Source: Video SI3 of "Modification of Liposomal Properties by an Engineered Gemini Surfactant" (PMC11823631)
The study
The authors add a nicotinic-acid-based gemini surfactant (NAGS: two charged pyridinium headgroups joined by a rigid linker, two 16-carbon chains) to artificial phosphatidylcholine membranes and test its effect on membrane structure and phase behaviour. No living cells are involved.

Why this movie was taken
It belongs to the experiments on a lipid with one unsaturated chain. It shows a giant unilamellar vesicle of POPC with 30 mol % NAGS, made by electroformation in sucrose solution at about 40 °C and watched by epifluorescence on an inverted microscope after cooling to room temperature (about 22 °C). The membrane carries 2 mol % of the dye DiI-C12 (shown in grey levels), which is known to prefer disordered lipid regions, so brightness reports where the dye sits. Epifluorescence also collects out-of-focus light from the rest of the vesicle. Single panel; printed clock in seconds, from 0 to about 81 s; scale bar 30 µm.

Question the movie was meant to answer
At room temperature, how is the dye distributed over the vesicle, and how do the membrane's shape and pattern behave over time?

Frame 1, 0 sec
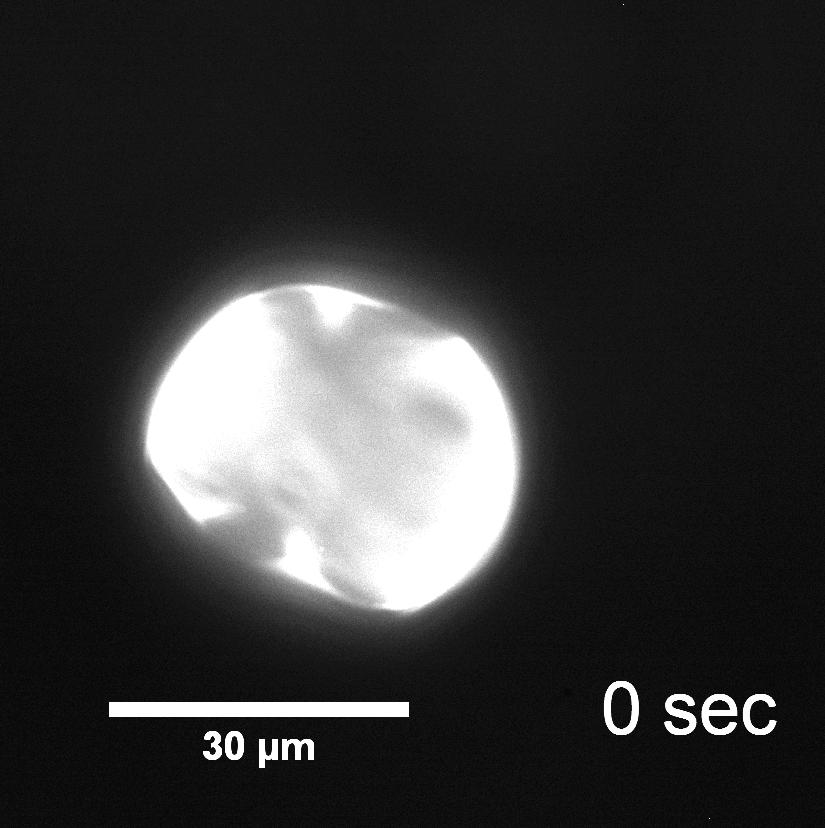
The vesicle is a single closed lipid bilayer around sucrose solution, with no proteins or cytoskeleton, so its shape and pattern come from lipid packing, line tension, bending stiffness and the balance of area to volume. POPC alone is fluid at 22 °C because its kinked oleoyl chain hinders packing, and such a membrane should be smooth, rounded and evenly dyed. NAGS adds two straight 16-carbon chains on a rigid, charged head, and the experiment asks whether, after cooling, it stays mixed or gathers into more ordered regions that exclude DiI-C12.

The membrane has already separated laterally: dye-rich lobes, presumably disordered and POPC-rich, lie beside dye-poor areas, presumably NAGS-enriched and tightly packed. The dye-poor areas form an irregular, connected band with angular borders and bright wedges rather than round islands. Where they reach the rim, the contour runs nearly straight and meets the bulging dye-rich lobes at corners, so the roughly 37 µm vesicle looks faceted. This suggests stiff, possibly gel-like domains, since line tension usually rounds fluid ones. One frame cannot show whether they flow, however, and out-of-focus light from the opposite membrane makes the dye-poor areas look less depleted than they may be.

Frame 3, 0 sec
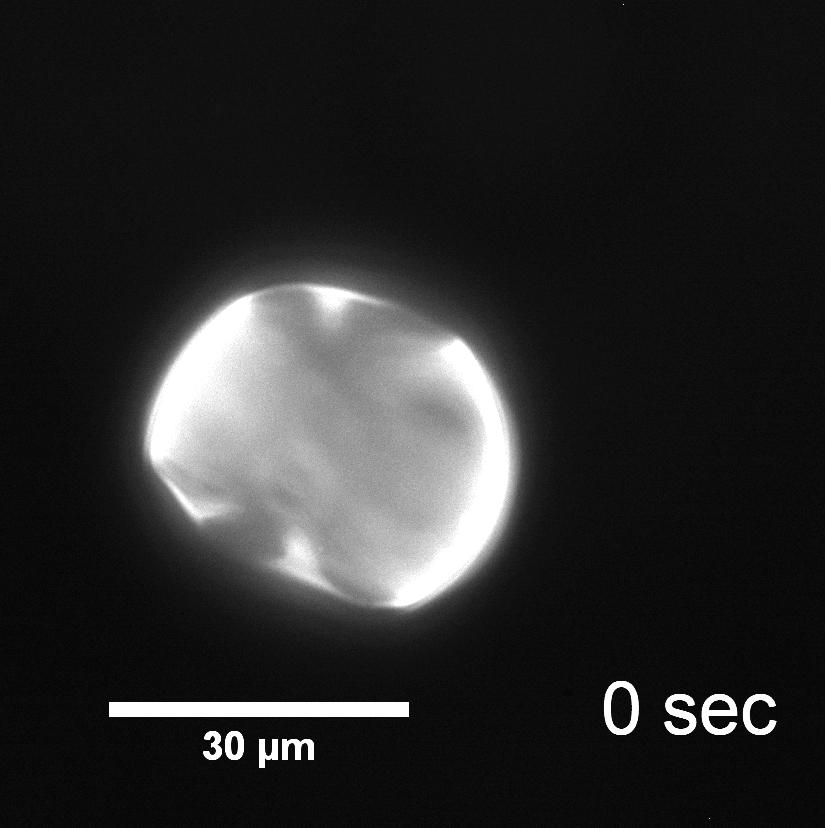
The membrane's shape and pattern hold still over this interval of less than a second. The corners, the nearly straight facets and the dye-rich wedges keep their places, so neither the lipid domains nor the contour visibly relaxes. The whole field dims together, by about a quarter on the vesicle face and by a similar fraction in the background outside it, so exposure, illumination or display scaling has changed. Bleaching of DiI-C12 or dye moving between phases would not dim the surroundings in a single equal step.

With less saturation, the partition is clearer at the rim. Dye-rich membrane forms two long curved arcs on opposite sides, ending abruptly at corners beside dye-poor stretches. Such sharp boundaries support lateral phase separation, and their coincidence with bends suggests that the phases differ in stiffness, probably with NAGS-rich membrane resisting curvature. One short straight facet carries dye along its edge, however, so flatness does not map perfectly onto dye exclusion.

The earlier note overstated the breadth of the dye-rich lobes: saturation widened them, and edge-on membrane also brightens the rim.

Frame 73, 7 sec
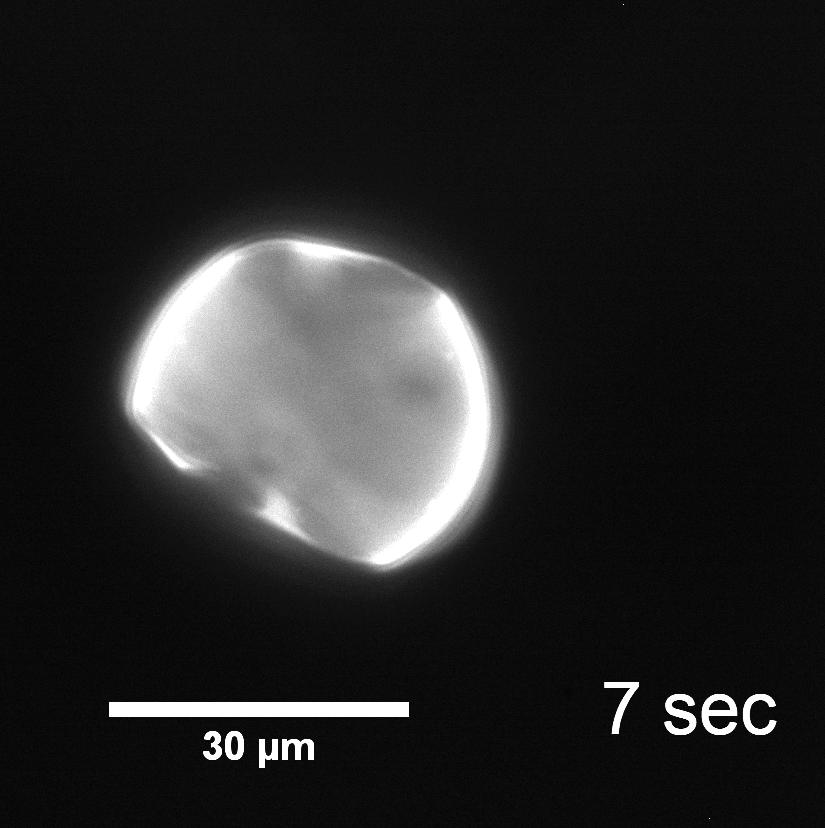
The vesicle travels as one body, drifting about 5 µm in 7 s at a fairly steady pace while keeping its faceted outline and the order of its domains. Convection in the sucrose probably carries it, since a bilayer has no motor of its own.

The membrane also seems to roll slightly. The faint dye-poor patches on its face lag behind the rim, and the dye-rich wedges at the edges look shorter, as expected if they turn toward edge-on. Dye-rich lipid shrinking is possible but less likely, because the corners and long dye-rich arcs persist. A softer second outline along the rim suggests some change in focus, which would also blur the wedges.

The boundaries stay angular throughout. In fluid–fluid mixtures, line tension usually rounds micrometre-sized domains within about a second, so this persistence strengthens the case for solid-like, probably NAGS-rich membrane, though very low line tension could also slow rounding.

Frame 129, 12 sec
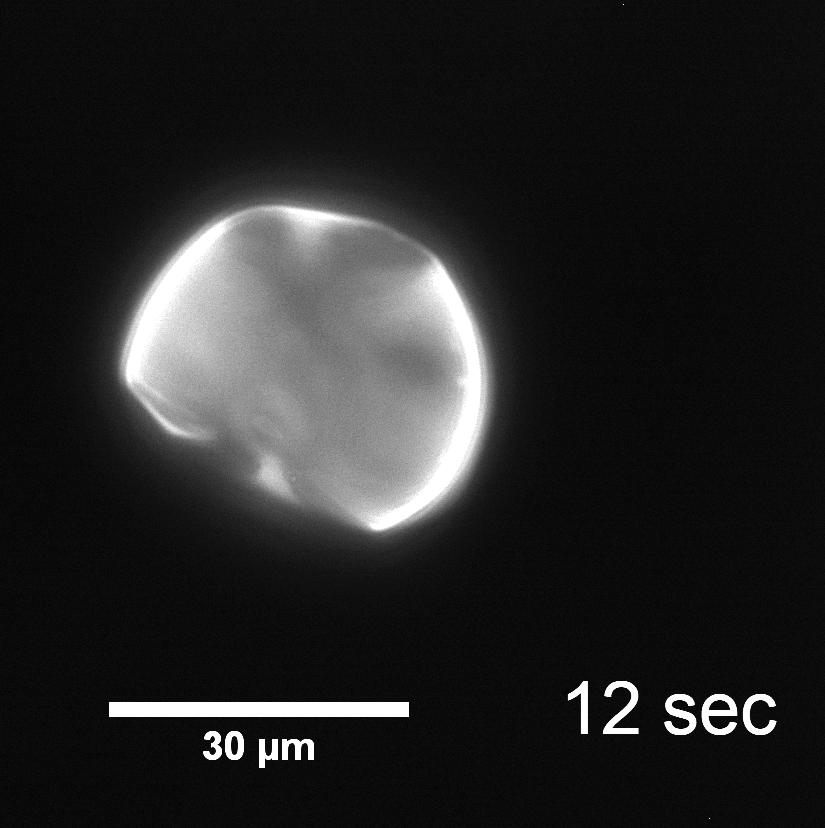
The vesicle keeps its domain pattern while drifting another 3 µm or so, at nearly the earlier pace, and it goes on rolling slowly. Before the focus changes, the dye-poor patches and their borders creep about 0.5–0.8 µm toward the dented side relative to the far rim in 6 s. All move the same way, as expected if the whole cap turns, and no domain visibly merges or rounds.

In the last second the wedges lengthen, the dye-poor patch near one long arc darkens and the doubled rim sharpens. Such a sudden, vesicle-wide change fits refocusing better than lipid redistribution, so the earlier shortening of the wedges was probably partly focus too.

At this focus, the dye-poor side looks slightly indented between the short dye-rich edge and the neighbouring wedge. A closed bilayer with spare area can hold such a dent if NAGS-rich membrane is stiff, but whether it has just formed or was hidden is unclear.

A bright speck lies on the opposite dye-rich arc, well away from its corner. Near 11 s two specks are visible on that arc at once, about 5 µm apart, so this need not be one object sliding through fluid membrane.

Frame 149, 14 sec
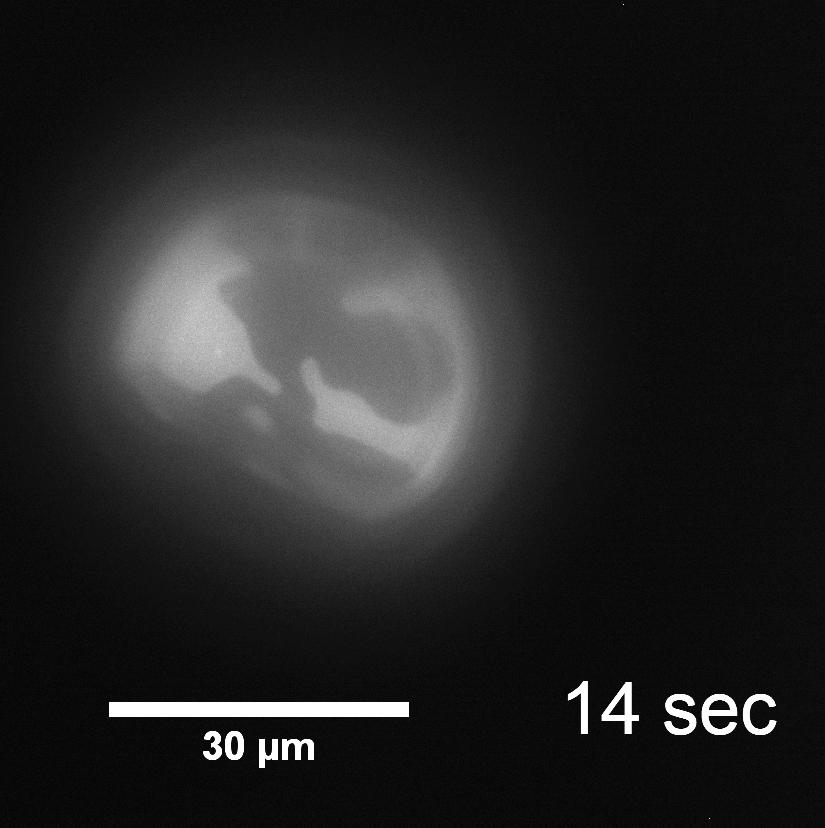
The vesicle shows the pattern on one of its caps as the focal plane moves from its equator toward one pole; the lipids are not separating anew. The structures appear in sequence from rim to centre, with wedges extending into arms while the rim blurs, too orderly and quick for lipid rearrangement.

Dye-poor membrane, presumably NAGS-enriched, forms a continuous branching area across the cap. Dye-rich membrane is confined to a broad patch with a tapering tail, a hooked arm, a branching strip and a small islet near the indentation. The wedges seen earlier were the edges of such domains. Two dye-rich tips lie only 3–4 µm apart without merging or retracting during the brief time both are sharp, which fits a stiff phase between them.

Earlier notes overstated how angular the boundaries are: many curve smoothly, including a rounded dye-poor bay about 11 µm wide. Line tension may have smoothed them before the phase stiffened, so curvature alone cannot establish fluidity.

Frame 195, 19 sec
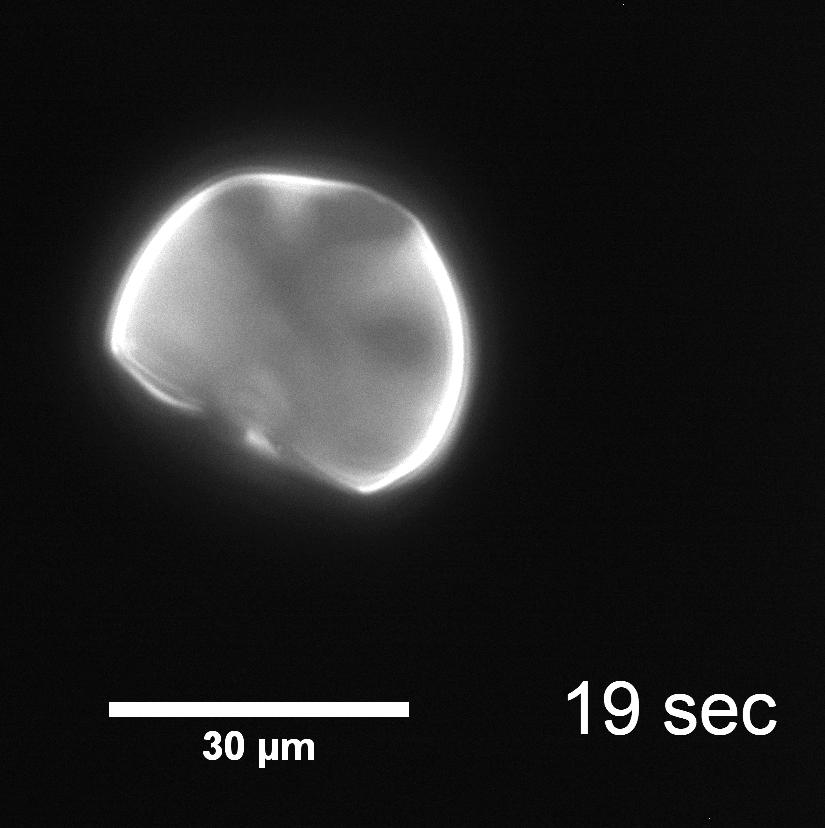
The vesicle keeps its domain map as the focal plane returns from the cap to the equator. Within about 3 s the hooked arm, the branching strip and the dye-poor bay blur in place while the rim sharpens, reversing the earlier sequence. That reversal confirms a fixed pattern seen at different depths, with no sign of domains merging, and the membrane then holds its form for the last 2 s while drifting only 1–2 µm.

The dented side now looks more complex than a simple flat facet. Two dye-rich edges fan out from one corner and stay distinct as focus changes, so they are probably membrane seen edge-on at two depths, as a ridge or shallow fold would give. The dye-poor gap beside them holds another small dye-rich patch at the rim, so the dent probably lies where stiff and fluid membrane interleave. The opposite dye-poor stretch bows gently outward, however, so the earlier link between dye exclusion and flat facets was too strong.

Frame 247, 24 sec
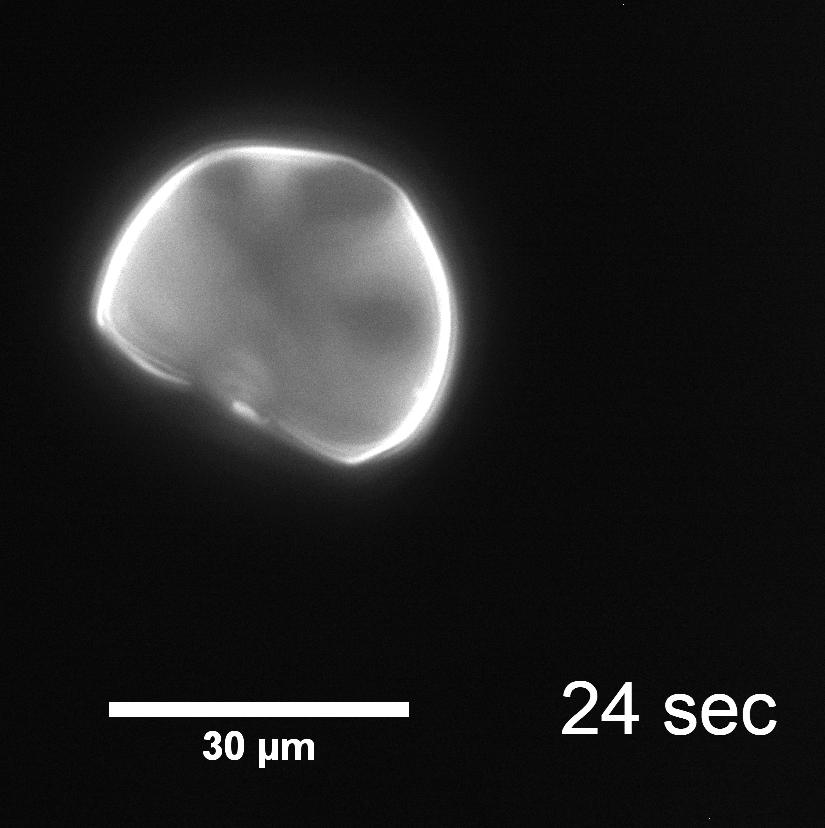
The vesicle keeps both its domain pattern and its dented, cornered shape while drifting another 3 µm or so at nearly the earlier pace. The two corners of the dented side stay about 29 µm apart. The dye-poor patches and wedges creep about 0.6–0.9 µm toward the dent relative to the far rim in 5 s, although the focus is steady, so the vesicle is slowly rolling as it is carried and presents a slightly different face. They move together, without visible deformation.

A stable pattern does not mean immobile molecules. In other fluid bilayers, lipids and dyes diffuse several micrometres in a few seconds, so DiI-C12 is probably mixing within the dye-rich membrane while its preference for disordered lipid maintains the boundaries. A fluid membrane slack enough to dent would usually show thermal undulations, yet none is obvious here, which suggests that stiff, probably NAGS-rich regions brace the contour.

The small dye-rich patch in the dent gradually sharpens into a thin strip in the same place, more consistent with slight refocusing or rolling than with lipid redistribution. A speck becomes visible on the long arc only at the end, so the idea that one slides along it remains unsupported.

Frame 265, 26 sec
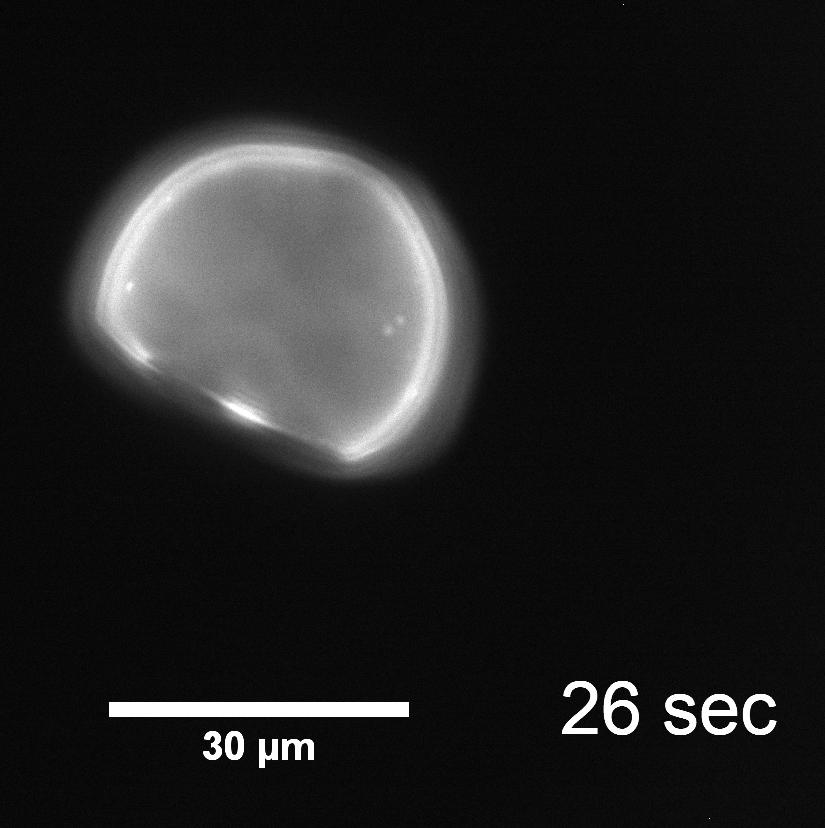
The vesicle probably keeps its separated domains, although its face now looks almost uniformly dyed. The wedges and dye-poor patches fade within a few tenths of a second as the rim broadens and gains a halo, then fade again in a second step. Lipids diffusing micrometres per second could not mix domains about 10 µm wide that fast, so refocusing away from the equator, probably toward the pole opposite the earlier cap, explains the loss better.

The dented side tells us about shape in depth. Its edge stays comparatively sharp and looks straighter, while the dye-rich strip grows from about 3 to 6 µm and brightens. This suggests a steep, wall-like facet whose dye-rich patch is broader at this depth, still flanked by dye-poor membrane.

A speck appears near one corner, and a pair about 1.5 µm apart near the far arc; these may be small lipid aggregates or vesicles. The corners move less than 1 µm, so the drift has probably slowed.

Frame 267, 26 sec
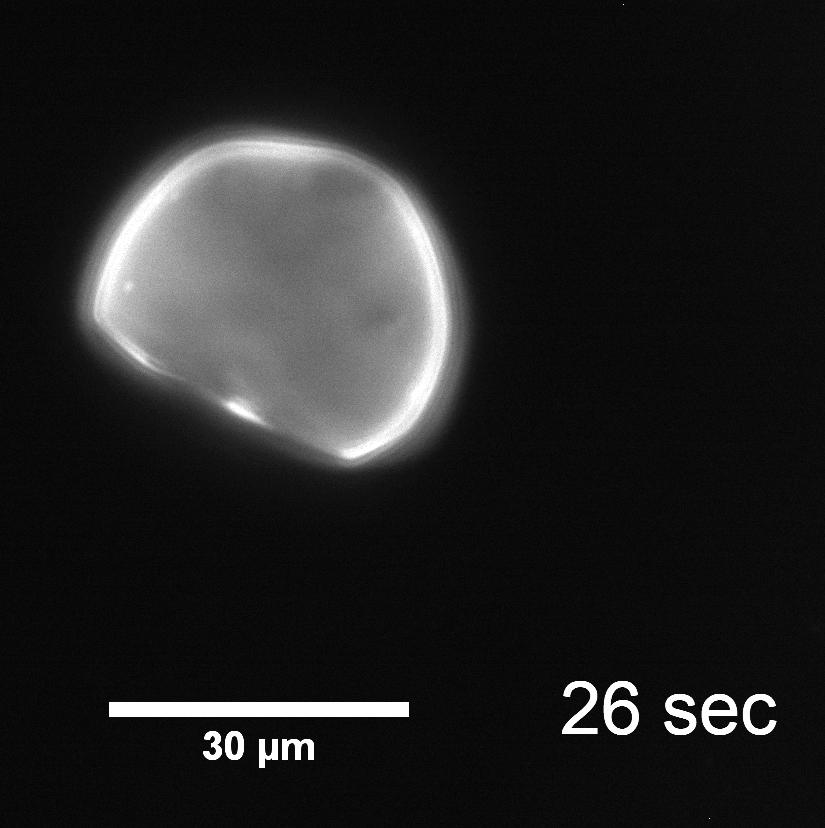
The vesicle keeps its separated domains, and they start to reappear as the focal plane returns partway toward the equator. In under a second the halo shrinks, the rim sharpens, and faint dye-poor patches darken again on the face, including one near the far arc. This reversal supports the earlier reading that the domains had only been defocused, since lipids that had truly mixed would be unlikely to separate again so quickly in the same places.

The membrane's shape differs with depth. Nearer the equator, the dented side shows a slight inward bend between one corner and the dye-rich strip, which shortens from about 7 to 5 µm. The opposite side has a flatter stretch of about 11 µm, although blur may have rounded it before. The corners move less than 1 µm, so the vesicle itself probably has not deformed.

The paired specks vanish and the one near the corner dims in place, so they probably lie nearer the pole than the rim now in focus.

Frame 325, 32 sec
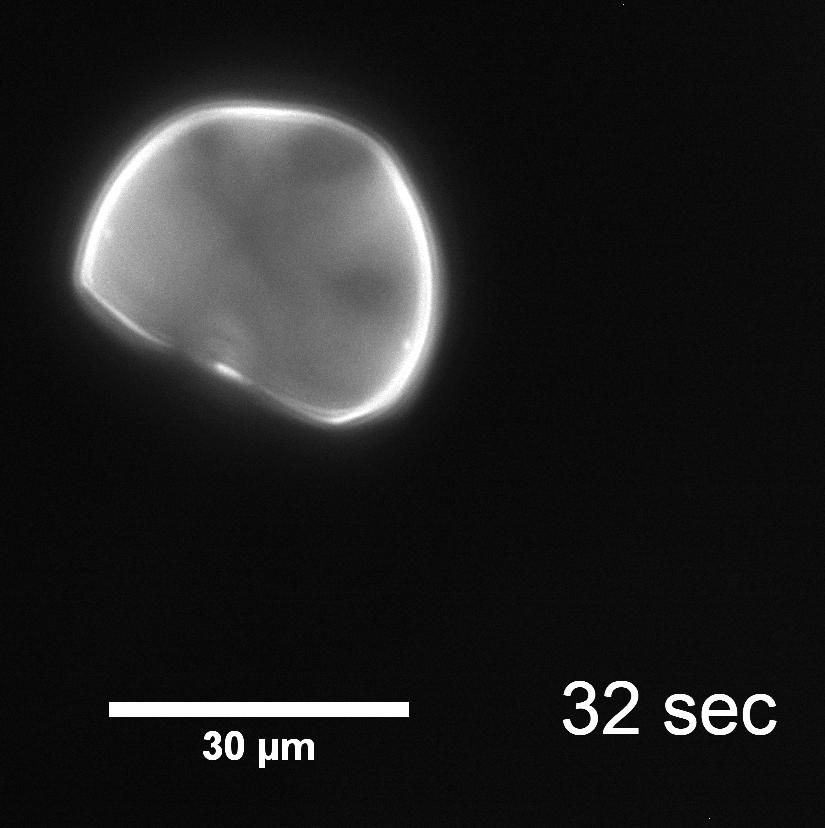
The vesicle keeps its separated domains, and small objects may be moving on a membrane whose larger pattern stays put. By 27 s the dye-poor patches and dye-rich wedges are clear again in their earlier positions, completing the refocusing, and they then persist with no visible merging or rounding. The two corners stay about 29 µm apart without rotating, while slow drift, quicker in the final second, carries the vesicle about 3.5 µm.

A speck near one corner shifts unsteadily, ending about 2 µm farther along the adjoining dye-rich arc, although the corner and wedges keep their relations. If it is one membrane-bound aggregate, this suggests Brownian motion in fluid, dye-rich lipid, and it weakens the earlier statement that sliding specks were unsupported. A freely diffusing object near the membrane remains possible.

Faint nested curves now lie inside the dent's dye-rich strip. They may be a small fold or bud, though defocus fringes could look similar.

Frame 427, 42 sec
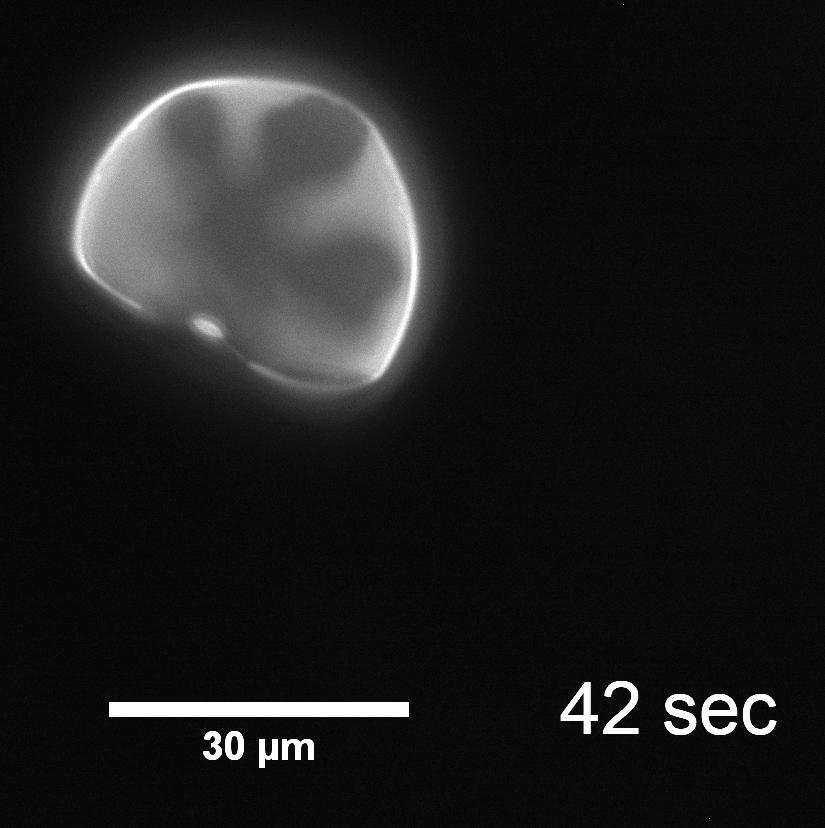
The vesicle keeps the same lateral phase separation but has rolled, carrying its pattern toward the dented side. As focus steps to the cap, the branching dye-poor area seen at 14 s returns by 41 s, its bay still about 11 µm wide and its dye-rich arms neither merged nor retracted. The hooked arm now lies about 15 µm from the far rim instead of 10 µm, two lobes beside that rim face the viewer more fully, and the dye-poor strip along the dented side has thinned to a sliver at the edge. The arms keep their arrangement, so the whole membrane has probably turned by very roughly 10–20°. Thermal rotation should turn a sphere this large only a few degrees in that time, so weak flow is likelier; a jolt of about 1 µm and back near 33 s also suggests an outside disturbance.

One dye-rich arm narrows to about 1 µm. Line tension would normally pull so thin a finger back within seconds if both phases were freely fluid, so its persistence favours a solid-like, probably NAGS-rich phase around it.

In the dent, diffuse light resolves into an oval dye-rich islet about 3 µm long, so the suggested fold or bud was probably this islet out of focus.

